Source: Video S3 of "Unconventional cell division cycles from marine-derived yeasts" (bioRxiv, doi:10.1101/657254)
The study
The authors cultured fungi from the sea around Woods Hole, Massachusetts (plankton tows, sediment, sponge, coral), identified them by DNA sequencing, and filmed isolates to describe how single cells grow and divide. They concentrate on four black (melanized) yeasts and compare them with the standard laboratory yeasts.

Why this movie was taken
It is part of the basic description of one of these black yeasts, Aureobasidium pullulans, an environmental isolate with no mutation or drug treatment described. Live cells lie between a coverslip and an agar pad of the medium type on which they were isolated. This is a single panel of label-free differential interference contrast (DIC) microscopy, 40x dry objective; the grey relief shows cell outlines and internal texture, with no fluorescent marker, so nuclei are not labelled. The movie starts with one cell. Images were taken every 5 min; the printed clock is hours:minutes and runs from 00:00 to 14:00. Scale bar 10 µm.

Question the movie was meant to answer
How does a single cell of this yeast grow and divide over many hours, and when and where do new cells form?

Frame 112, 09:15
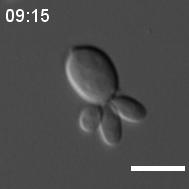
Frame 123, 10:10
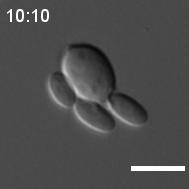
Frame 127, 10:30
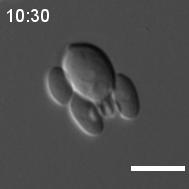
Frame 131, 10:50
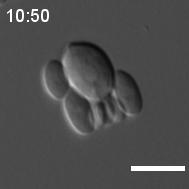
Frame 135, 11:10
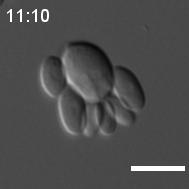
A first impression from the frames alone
Each brood shows an abrupt bud pivot about 80-95 min after emergence, well before release, suggesting two-step separation. Seen: a first-brood bud changes posture in one 5 min step at 09:10-09:15. A second-brood bud swings at 11:35-11:40, and a third-brood bud suddenly looks shorter at 13:55-14:00. The steps are about 145 and 140 min apart, matching the 2 h 20-30 min brood period, and each comes about 80-95 min after its brood emerged. In the first two broods clear displacement from the pole came later, at about 10:05-10:15 and 12:40-13:00, as the next buds appeared. Inference: the pivot may mark neck weakening or septum completion, with full wall splitting held until the next budding round. The notes treat the pivots singly and do not point out this timing. The caveats are that only three events exist, the last falls on the final frame, and crowding or a focus change could mimic a pivot.

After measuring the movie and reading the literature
Crowded yeast buds sometimes snap sideways
In a fungus that makes several buds at once, some buds lying over a neighbour flip to a new position within five minutes, while the few buds followed with free space did not, so crowding is a likelier cause than a timed step of division, though neither cause was tested directly.

No test of cause was possible: these are single-plane DIC films without a septum marker or z-stack. What follows is description plus a small comparison.

The founder makes three broods at one pole, emerging about 07:45, 10:15 and 12:35. The first reader proposed one abrupt pivot per brood, 80-95 min after emergence, marking neck closure. Two of the three named steps hold up, at 09:15 and 11:40 (1.57 and 1.91 times the local baseline). The third lies on a last frame that itself shifts, scores no rise over its running median, and cannot be followed.

The timing claim is weaker than it looked. In both broods that can be followed, another step comes later: the same first-brood bud at 115 min (2.95, the largest) and a second-brood sibling at 105 min (1.79). The 140-145 min spacing largely repeats the brood spacing.

In 3 of 3 named events the bud overlapped a neighbour in projection beforehand and did so less or not at all afterwards. Video S4 offers four broods. Both overlapped broods show a sudden step, at 70 min (3.12) and about 95 min (4.69); neither of the two free broods does through 75-100 min. But only the first S4 step clearly unstacks the buds: after the second they stay stacked, and distant cells moved too. Several third-brood buds in the main film also remain overlapped at about 85 min. Overlap is therefore not sufficient. Crowding remains the best explanation (about 60%), as inference.

Neck closure may still be permissive. In 5 of 5 broods with a young-bud step, counting the doubtful last frame, none came before about 70 min; earlier high scores in the main film are older daughters moving. Cytokinesis in this species is published at 70 +/- 10.4 min after emergence, after growth ends, and two measured buds here slow near the pivots. Bud size rises over the same interval, so the two cannot be separated, and the free broods show that age alone did not produce a step.

The source paper's A. pullulans text, Figures 2 and 5, Filming methods and Table S1 do not report bud swings; Figure 2C does show overlapping buds. Cytokinesis followed by wall separation is ordinary in yeast (abstract), and mechanical rearrangement under agarose is known in bacteria. What is left as new is modest: abrupt posture changes of crowded buds in a multi-budding yeast, seen in one founder in S3 and two of three in S4.

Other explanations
1. Neck closure or septation turns the neck into a hinge, and crowding then tips the bud (about 25%). For: in 5 of 5 broods with a young-bud step (3 in S3 including the last-frame event, 2 in S4) it fell at about 70 min or later; published cytokinesis is 70 +/- 10.4 min after emergence (other strain and conditions); growth slows near the pivots in 2 measured S3 buds and the ring marks buds that have finished growing. Against: no marker; the 2 free S4 broods pass this age without a step; bud size rises over the same interval. Buds keep elongating slowly after the pivot. Siblings of the same age do not all move.
2. Septation as an autonomous trigger without crowding: about 5%; 0 of 2 free broods stepped.
3. A once-per-brood clock: not supported; extra steps in 2 of 2 followable broods, and the 140-145 min spacing largely follows the brood spacing.
4. Imaging artefact, drift, fluid flow or pad settling (about 10%): rejected for frame 112 and unlikely for 141; open for 169 and for S4 189.

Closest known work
Nearest opened: PMC13131616 (passages read): same species, mitosis 63.5 +/- 10.5 min and cytokinesis 70 +/- 10.4 min after emergence (n = 150 buds). Same bud-age clock; the passages read say nothing of bud swings or physical release. What is left as new is only a description: abrupt posture changes of crowded buds at or after that age.
PMC12247967 (passages read): cytokinetic ring appears after buds finish growing; no posture data in the passages read.
PMC4208374 (passages read): mechanical forces reorganise E. coli under agarose from one plane to stacked; other organism, opposite direction.
PMC4038553 (abstract only in a check, not opened): in budding yeast, ring, septa, then enzymatic degradation of the primary septum, so two-step separation is ordinary.

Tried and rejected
Drift and focus as the general cause. S4 frame 109 (ratio 1.61, age 90 min, free buds) would have supported an autonomous pivot; it is a whole-field jitter of 1.7 px reversed in the next frame. My first reading that S4 frame 189 was an unstacking event is withdrawn: overlap persists. Early high scores at S3 frames 127, 134-136, 157 and 162 were checked for young-bud pivots and are mainly older daughters moving. Tip tracking failed for the left brood-1 bud and the S4 right founder. Movies S1, S2, S5 and S6 were not opened (other species).

